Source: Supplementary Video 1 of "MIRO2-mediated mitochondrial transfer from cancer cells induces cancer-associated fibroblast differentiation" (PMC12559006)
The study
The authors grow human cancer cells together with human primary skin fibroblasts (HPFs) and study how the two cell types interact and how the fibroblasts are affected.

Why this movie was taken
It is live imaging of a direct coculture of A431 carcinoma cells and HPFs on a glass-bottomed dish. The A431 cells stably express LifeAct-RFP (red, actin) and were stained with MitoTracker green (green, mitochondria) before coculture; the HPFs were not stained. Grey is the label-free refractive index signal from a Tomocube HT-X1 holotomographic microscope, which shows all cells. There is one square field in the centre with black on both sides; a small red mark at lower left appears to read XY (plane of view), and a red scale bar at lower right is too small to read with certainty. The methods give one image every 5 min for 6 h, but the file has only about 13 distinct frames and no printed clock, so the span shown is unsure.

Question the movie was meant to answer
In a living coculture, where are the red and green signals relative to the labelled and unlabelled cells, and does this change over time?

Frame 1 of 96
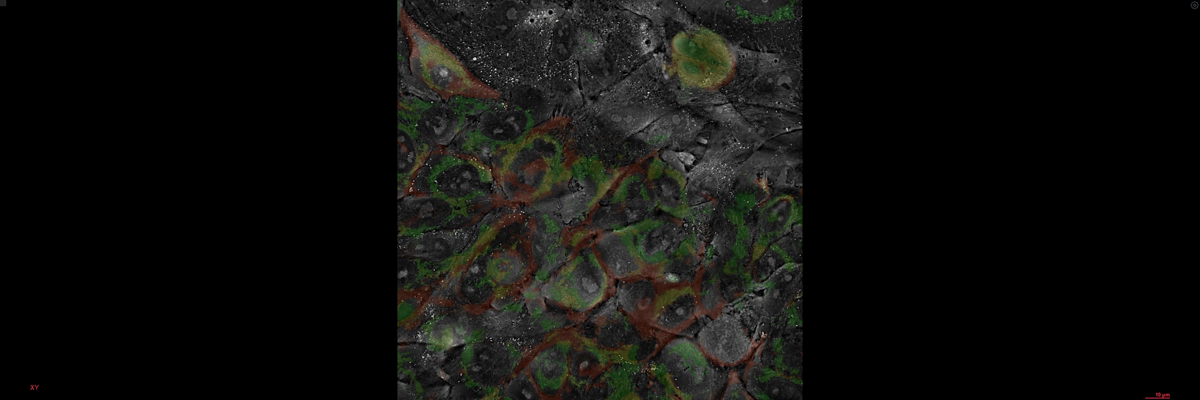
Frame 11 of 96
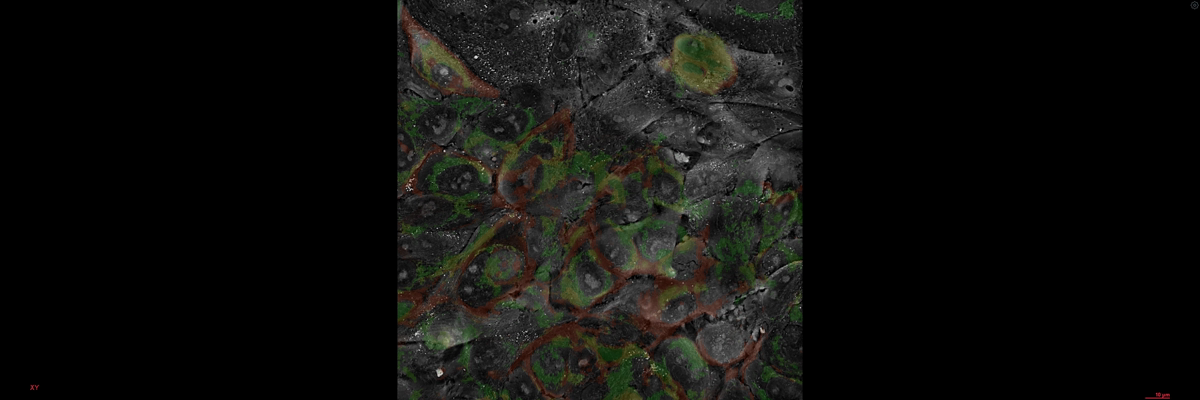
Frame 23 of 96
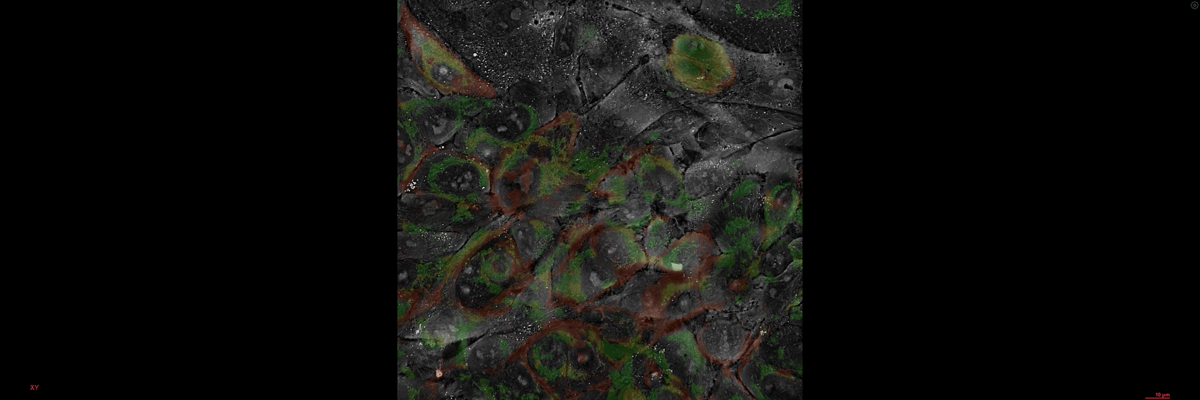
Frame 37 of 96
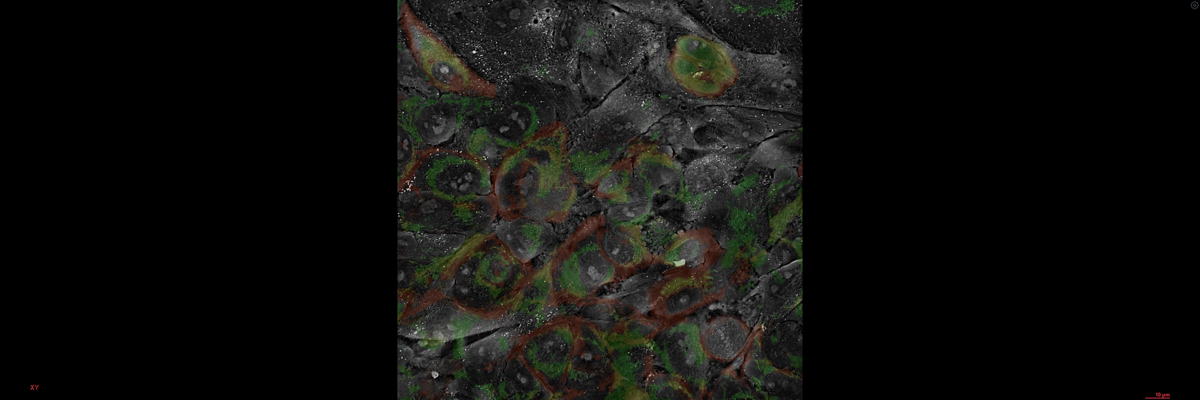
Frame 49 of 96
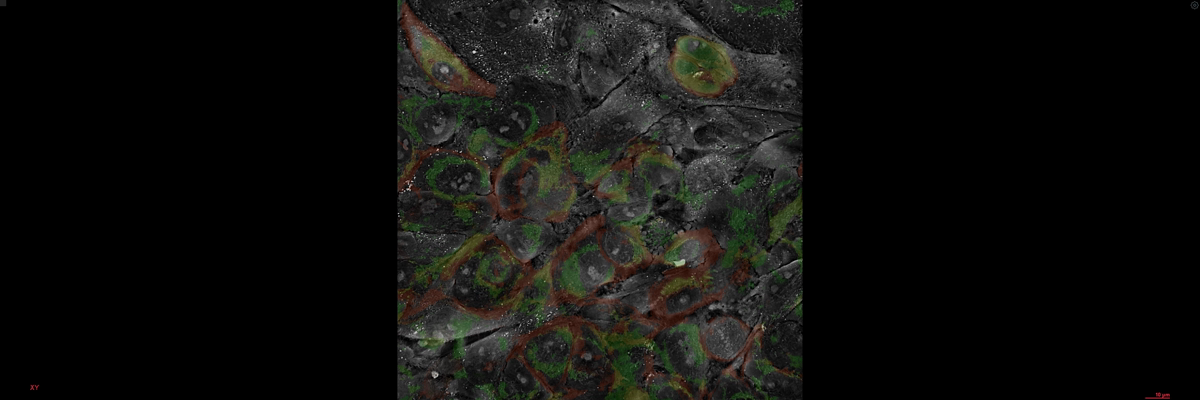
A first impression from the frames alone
A transient MitoTracker plume at a bulging A431 flank precedes grains deeper in the adjacent fibroblast. Seen: the A431 body bulges at frame 11 with LifeAct-free MitoTracker signal just outside its border. By frame 23 the bulge is gone and a small patch remains. By frame 37 grains lie farther into that fibroblast. Inference: this order suggests local release of mitochondria, by blebs, vesicles or a thin contact, followed by fibroblast uptake without carcinoma actin. That would be a contact-site mode distinct from a long nanotube. Grains cannot be traced one by one between such sparse images.

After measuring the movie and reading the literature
Green specks beside a cancer cell cluster
At one site in one movie, dye-labelled material beside a cancer cell cluster is followed by green specks in the next fibroblast; the paper already shows this in a figure, and eight images five minutes apart cannot show whether the cluster released those specks.

What cannot be tested comes first. Grains cannot be followed one by one, there is no depth or membrane label, and my search for a bridge between patch and grains failed its own positive control. The route is therefore untested.

A431 carcinoma cells carry red actin and green mitochondrial dye; fibroblasts carry neither. The reader saw green material at a bulging A431 border, then grains deeper in the neighbouring fibroblast, and proposed local release and uptake.

This is one event at one cluster in eight distinct images, about 5 min apart. The signals are real: a 117 px plume 2-14 px outside the red outline at frame 11, a separate patch at frame 23, and main grains 32-45 px out at frame 37.

Details change the picture. Pieces of the plume exist in frame 1. The plume has weak red; the patch and grains have none at frames 23-37. The bulge is LifeAct-positive and beside the plume. Patch and grains are visible together, so that patch did not become those grains. The rendering hides weak signal, since unlabelled pixels read exactly zero, so grains may have been present below the cutoff.

Five new green patches were counted in the upper fibroblast field, three at step 23 to 37. Two of these three lie in one other area 44 um away from the near grains. This hints at a cause not specific to the plume, but the evidence is weak: the chance of sharing a step is 1/7, a one-image shift still gives r = 0.76, three of five patches are near the cluster, and the far ones may be transfers from other A431 cells. No focus jump or general rise in green was found. The amount of green at frame 37 is also close to that of the plume, as release would allow, although the sum is not conserved at frames 23 and 50. I put no causal link at about 50%, local release 20%, nanotube 15% and dye transfer 15%.

The event is published. Fig. 1g marks the plume, patch and grains with arrows, calls them mitochondrial transfer, and the text takes them as confirming nanotubes. By eye I see no tube here, so this site alone does not favour nanotubes. Vesicle transfer and contact-dependent dye transfer are known elsewhere. Genetic labels and mitochondrial DNA in Fig. 2 and MIRO2 knockdown in Fig. 7 support transfer in general, not its route at this contact.

The finding is a partly correct description of a published panel, with a mechanism these images cannot decide.

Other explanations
The deep grains (exclusive with the 50% above):
- Local release by bleb, vesicle or thin contact, then uptake: about 20%. For: order in time and place; a red-free patch moving out about 11 px (4.5 um) over two steps; summed green at frame 37 (1919) near that of the plume (2094); 3 of 5 new patches near the cluster. Against: patch and grains coexist, sum not conserved at frames 23 and 50, a far area starts at the same step, grains lie next to refractile granules already present in frame 1.
- Nanotube, as the authors say: about 15%. For: contact dependence, and the dihydrocytochalasin B and SEC3/SEC5 effects. Against: none seen by eye at this site in 8 images; my bridge test cannot exclude one.
- Dye passing without mitochondria: about 15%. For: MitoTracker Green does so in other systems. Against: no staining with conditioned medium; MIRO2 knockdown lowers the number of positive fibroblasts. Conditioned medium does not test contact-dependent dye transfer.

The plume itself (a separate question, can be true with any of the above):
- A thin A431 lamella that retracts: about 45%. For: red excess 4.0, and 5.7 at its base in frame 1; presence before frame 11; patch back at 2-5 px from the border at frame 90. Against: the detached patch has no clear red (-0.7 to 1.5) and stays separate over frames 23-63.
- "No red means fibroblast" is not safe: within the cluster 104-354 of about 2050-2420 green px per image have little or no red.

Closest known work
Nearest: PMC12559006 (source; opened in passages): same site, event and frames in Fig. 1g. Nothing observed here is left as new except the corrections (weak red in the plume, patch and grains coexisting, one far area starting at the same step); the nanotube-free route is a hypothesis only.
- PMC8496074 (opened in part): mitochondria-related vesicles pass between tumour cells and CAFs and are reduced by inhibitors of vesicle release. Same nanotube-free idea; other cells.
- PMC10917768 (opened in part): contact-dependent MitoTracker signal that is not mitochondria; MitoTracker Green also transfers.
- PMC13030966 (opened in part): MitoTracker dyes, Green included, move from astrocytes to neurons without mitochondria.
- PMC12591325 (opened in part): commentary on the source; lists adhesion, vesicles and free mitochondria as routes.
- PMC13643006 (opened in part): review; uptake of released mitochondria by macropinocytosis or phagocytosis.
- PMC4536488 (abstract only): contact-dependent transfer of organelles.

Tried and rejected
- Bridge test along the patch-to-grain line: its positive control failed, so discarded.
- Focus jump by refractive-index texture and correlation: none found. This counts against my focus reading.
- Display threshold drop: no rise in green in three always-green regions. Also against it, although a hard cutoff exists.
- Synchrony: r = 0.87, but 0.76 at a one-image shift and chance 1/7; kept only as weak evidence. My first draft leaned on it too hard (60% lowered to 50%, interpretation changed from not supported to cannot tell).
- Ring-sector counts: unstable because the masks left out green nuclei; replaced by the object table.
- Green far from red over the whole field: dominated by always-green cells; replaced by new-object detection, which finds the visible deep grains.
- A check returned no output; rerun as a check.

